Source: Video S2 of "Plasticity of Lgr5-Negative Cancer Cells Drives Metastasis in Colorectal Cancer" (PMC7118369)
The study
The authors use mouse colorectal cancer organoids (APC and TP53 loss, KRAS G12D), transplanted into immunodeficient NSG mice, to compare Lgr5+ cancer stem cells with Lgr5− cancer cells in metastasis.

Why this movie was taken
It is one of a set filming both cell types in primary tumours. Organoid cells were injected under the skin of the flank; the tumour was surgically exposed and imaged by two-photon microscopy in an anaesthetised mouse. All tumour cells express Confetti-RFP (red); Lgr5+ cells also express membrane eGFP (green). Host stroma is unlabelled; blue is probably second harmonic signal from collagen I (colour not stated). Single panel, one image per hour, clock 0 to 4 h. Dashed lines outline followed cells; solid lines are their tracks. White versus orange is not explained. Scale bar 50 µm.

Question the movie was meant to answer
How do the outlined tumour cells behave over 4 h, and do they carry the Lgr5 reporter?

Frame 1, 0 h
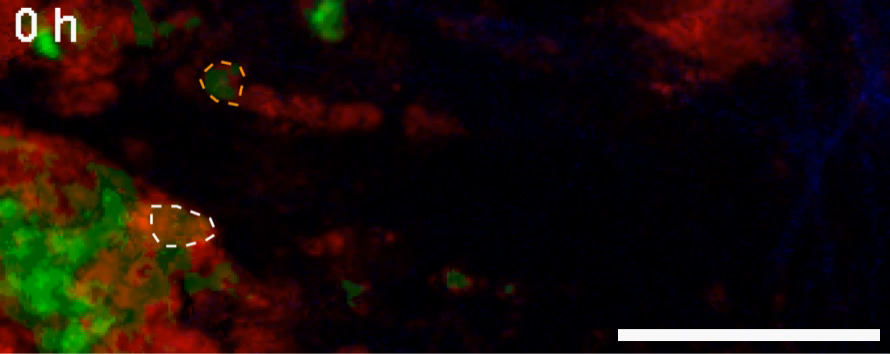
This is a living colorectal tumour in which cancer cells sit as epithelial nests within host stroma. Every cancer cell carries Confetti-RFP, and those expressing Lgr5, a Wnt target gene and stem-cell marker, add membrane eGFP. APC loss keeps Wnt signalling active in all of them, yet in colorectal tumours generally only some cells express Lgr5, partly because of cues from neighbours and stroma. To disseminate, a cell must loosen its contacts with the nest and crawl into surrounding matrix; the movie asks whether the outlined cells do this, and whether they carry the reporter.

At the start, the large nest is already a mosaic: strongly eGFP-positive cells fill its interior, with RFP-dominant cells among them and along much of its border. The white-outlined cell, about 12 µm long, still sits in that border, tapering toward the stroma; its RFP is clear, and dim eGFP covers it at about the level of the orange-outlined cell. Spillover from RFP does not explain this, since comparably RFP-rich strand cells show no eGFP, but signal from bright neighbours above or below could add to it. The orange-outlined cell lies outside the nest, at the end of a strand of RFP-positive cells. Other small tumour fragments, some eGFP-positive, are scattered nearby, so dispersal may have preceded filming. The dark spaces probably hold unlabelled host cells and matrix; faint collagen fibres appear farther off. One frame cannot show motility.

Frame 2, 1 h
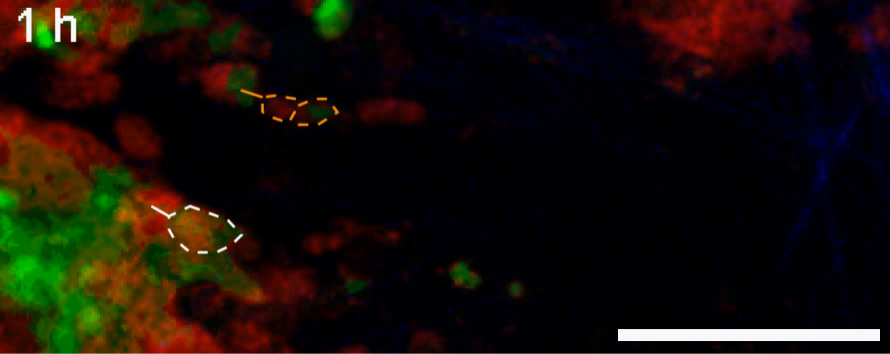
The white-outlined cell is starting to push out of the nest while still attached to it. Its stroma-facing tip has advanced about 5 µm and the cell has lengthened to about 14 µm, while eGFP-positive landmarks in the nest interior shifted by less than 2 µm, so tissue drift alone does not explain the movement. Its rear has followed, with RFP-positive neighbours still bordering it. This suggests crawling, probably through actin-driven extension at the front and remodelled rear contacts, though pushing by neighbours is possible, and RFP-positive cells newly visible beside the nest hint that focal depth may also have changed. Just below, a weakly eGFP-positive cell also tapers further into the stroma. Dim eGFP still covers the outlined cell, so it probably carries the reporter, unless the signal comes from cells above or below.

The orange outline now encloses two cells about 15 µm along the strand, only the leading one with dim eGFP. They occupy ground held by RFP-positive strand cells an hour earlier, and an eGFP-positive cell like the original remains near the starting position. The pair may therefore be strand neighbours rather than the original cell and a companion. Each has roughly half the original cell's outlined area, so size alone would allow a division, but daughters should share the reporter, and the rear cell has none detectable.

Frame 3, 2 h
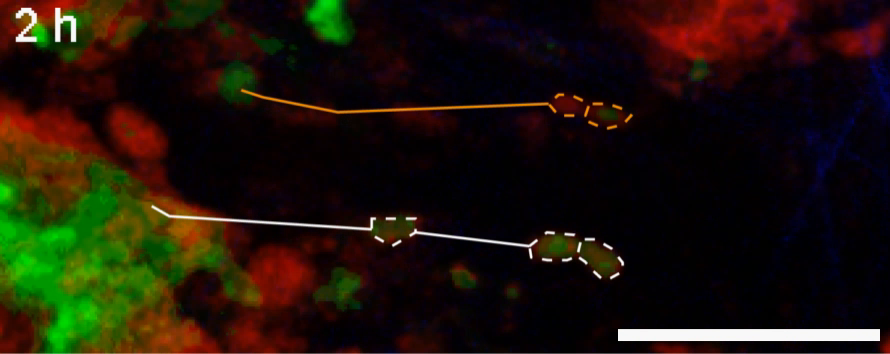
The border cell that was edging outward has probably not left the nest. At its former position a cell with the same mix of RFP and dim eGFP still forms the tumour edge, whose outer face has barely moved since 1 h. Yet the white track now links it to three small cells about 35 to 75 µm away, the two forward ones in stroma where no cell was visible an hour earlier. Two divisions within an hour are implausible, so these are probably other tumour cells that migrated in or entered the focal plane. Refocusing likely contributes: the RFP-positive strand has faded, while a round RFP-positive cell without detectable eGFP, about 12 µm wide, has become bright just outside the nest.

The orange pair is drawn about 55 µm farther on, again with an RFP-dominant cell behind one with dim eGFP, which fits two neighbours travelling in file. Stationary eGFP-positive fragments near the white path rule out drift. Such a pace, about 0.9 µm/min, is possible, since breast carcinoma cells reach about 1.2 µm/min on thin fibres (PMC8234170), so speed alone reveals neither the crawling mode nor whether these are the same cells. No visible collagen fibre runs along either path; one faint fibre beside the nest crosses the white one.

All three white cells show dim eGFP although their RFP is weaker than in cells with none. Spillover from RFP is therefore unlikely and some Lgr5 expression probable, though autofluorescent host cells remain possible.

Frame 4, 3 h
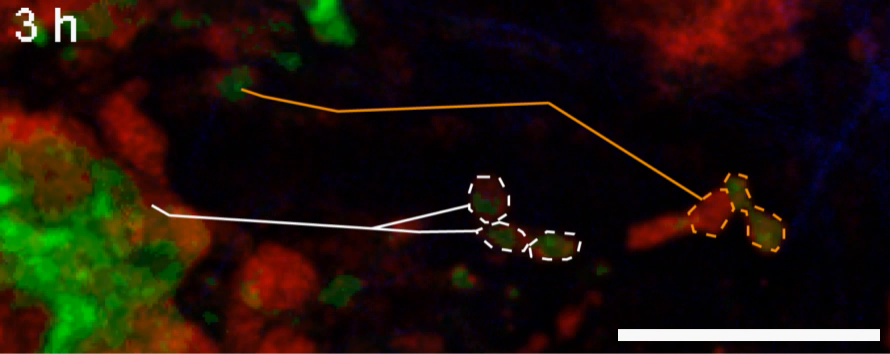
The two tracked groups now behave differently. If the track is right, the orange cells turn obliquely toward the white path and slow to roughly 35 µm over the hour, while eGFP-positive fragments near the nest hold position. The turn brings the leading cell within about 10 µm of the lower end of a branched collagen bundle, so the fibres or gaps beside them may guide it, though contact is not clear. A strongly RFP-positive cell without detectable eGFP now touches two smaller cells with dim eGFP and RFP, and an elongated RFP-positive cell lies just behind it. This looks like a mixed cluster, but the newcomers, brighter in RFP than the earlier pair, may have entered the focal plane.

The white group bunches up: its rear cell apparently catches up by about 20 µm, while its front lies about 9 µm behind its former position. One cell occupies almost the middle cell's earlier site, so the leader may have retreated or left the plane. The branched track could imply division, but three cells were already outlined, so regrouping fits better. At the nest edge, the cell resembling the original white-outlined one is still in place.

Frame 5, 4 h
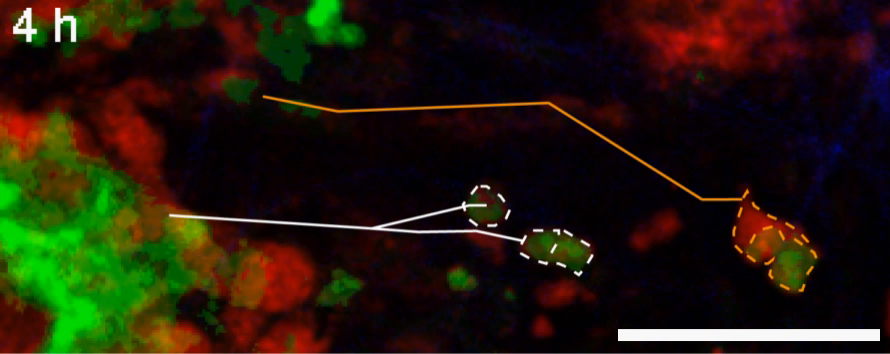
Both groups now slow and tighten, so this looks more like reorganising clusters than continued fast migration. The orange cells advance only about 8 µm and remain close to the collagen bundle, which may obstruct them. The RFP-bright cell becomes wedge-shaped, tapering at its rear and lying along two smaller cells. Renewed cell-cell adhesion may draw them together, but the middle cell now combines bright RFP with dim eGFP, as it would if the RFP-bright cell lay over or under it, so part of the compaction may be overlap in depth. The elongated RFP-positive cell stays put, shortens and loses contact with the group.

The two forward white cells close their gap, the rear one gaining about 7 µm and the front about 4 µm, while the third barely moves and is left behind. Nearby eGFP-positive fragments hold position, so drift is not responsible.

The leading orange cell and the white pair look brighter in eGFP, but the nest and stationary fragments brighten too, so this does not show that Lgr5 has been switched on. The orange group appears mixed for Lgr5. The white cells' eGFP shows no membrane rim, but neither do most strongly positive nest cells at this resolution, so it cannot count against the reporter. Such modest speeds make the earlier 55 µm jump more doubtful as one cell's journey.

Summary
APC loss keeps Wnt signalling active in these tumour cells, yet they differ in Lgr5 expression. The nest is a mosaic: strongly eGFP-positive cells fill its interior, while RFP-dominant cells occupy much of its border. A border cell can disseminate by extending into stroma, loosening its contacts with neighbours and crawling away.

The movie catches the start of this most directly between 0 and 1 h, when the white-outlined cell pushes about 5 µm outward, still attached to the nest. By 2 h the white track joins it to three small cells about 35 to 75 µm ahead, but a cell with the same RFP and eGFP mix still occupies its place at 2 and 3 h, so it probably never left. The orange pair lies about 55 µm farther on; hourly frames cannot show that these are the same cells.

The orange group turns and advances about 35 µm by 3 h, toward a collagen bundle, then only about 8 µm by 4 h as its cells become more compact or overlap. The white cells regroup and pair up, leaving one behind. Stationary nearby fragments rule out bulk drift, but cells that appear or fade between frames point to changes in focal depth.

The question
The movie answers this partly. Tumour cells outside the nest change position and regroup, alone or in small clusters (2 to 4 h), and one border cell begins to protrude (0 to 1 h). Complete departure and long-distance travel rest on the drawn tracks, which the frames do not support well: lookalike cells remain at both starting points, beside the nest at 2 and 3 h and at the orange start from 1 to 4 h.

Most outlined cells carry eGFP. The white cells' eGFP is dim but not RFP spillover, because cells richer in RFP show almost none, as do the outlined RFP-only cells of a companion movie. Autofluorescent host cells are not excluded. The orange group appears mixed, since an RFP-bright cell at 3 and 4 h lacks detectable eGFP beside companions that have it. The movie therefore fits a caption of Lgr5+ cells better than Lgr5−, without proving that every marked cell is positive.

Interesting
1. Cells outside the nest carry dimmer eGFP than its interior. They may lower Lgr5 after leaving niche signals and retain stable eGFP, or low-Lgr5 cells may leave preferentially; in patient-derived colorectal cancer organoids, LGR5− cell clusters migrate faster (PMC11026456). My confidence is low, since depth and autofluorescence affect brightness, and eGFP also rises in the nest and stationary fragments by 4 h. A short-lived Lgr5 reporter, or Lgr5 RNA staining of the imaged region, would test this.

2. Orange displacement falls from about 55 to 35 to 8 µm per hour as the cells near a branched collagen bundle. Dense matrix may stop them, or contact between cells may suppress migration. Confidence is low, because the first jump may join different cells. Imaging volumes every few minutes, with E-cadherin blockade and stronger collagen imaging, would separate these.

3. The orange cluster appears to combine cells with different eGFP levels. Mixed clusters could carry stem-like cells along with other cells. Confidence is moderate for mixed signal, low for cooperation. Multicolour clonal labelling and transplantation of mixed or pure clusters would test it.

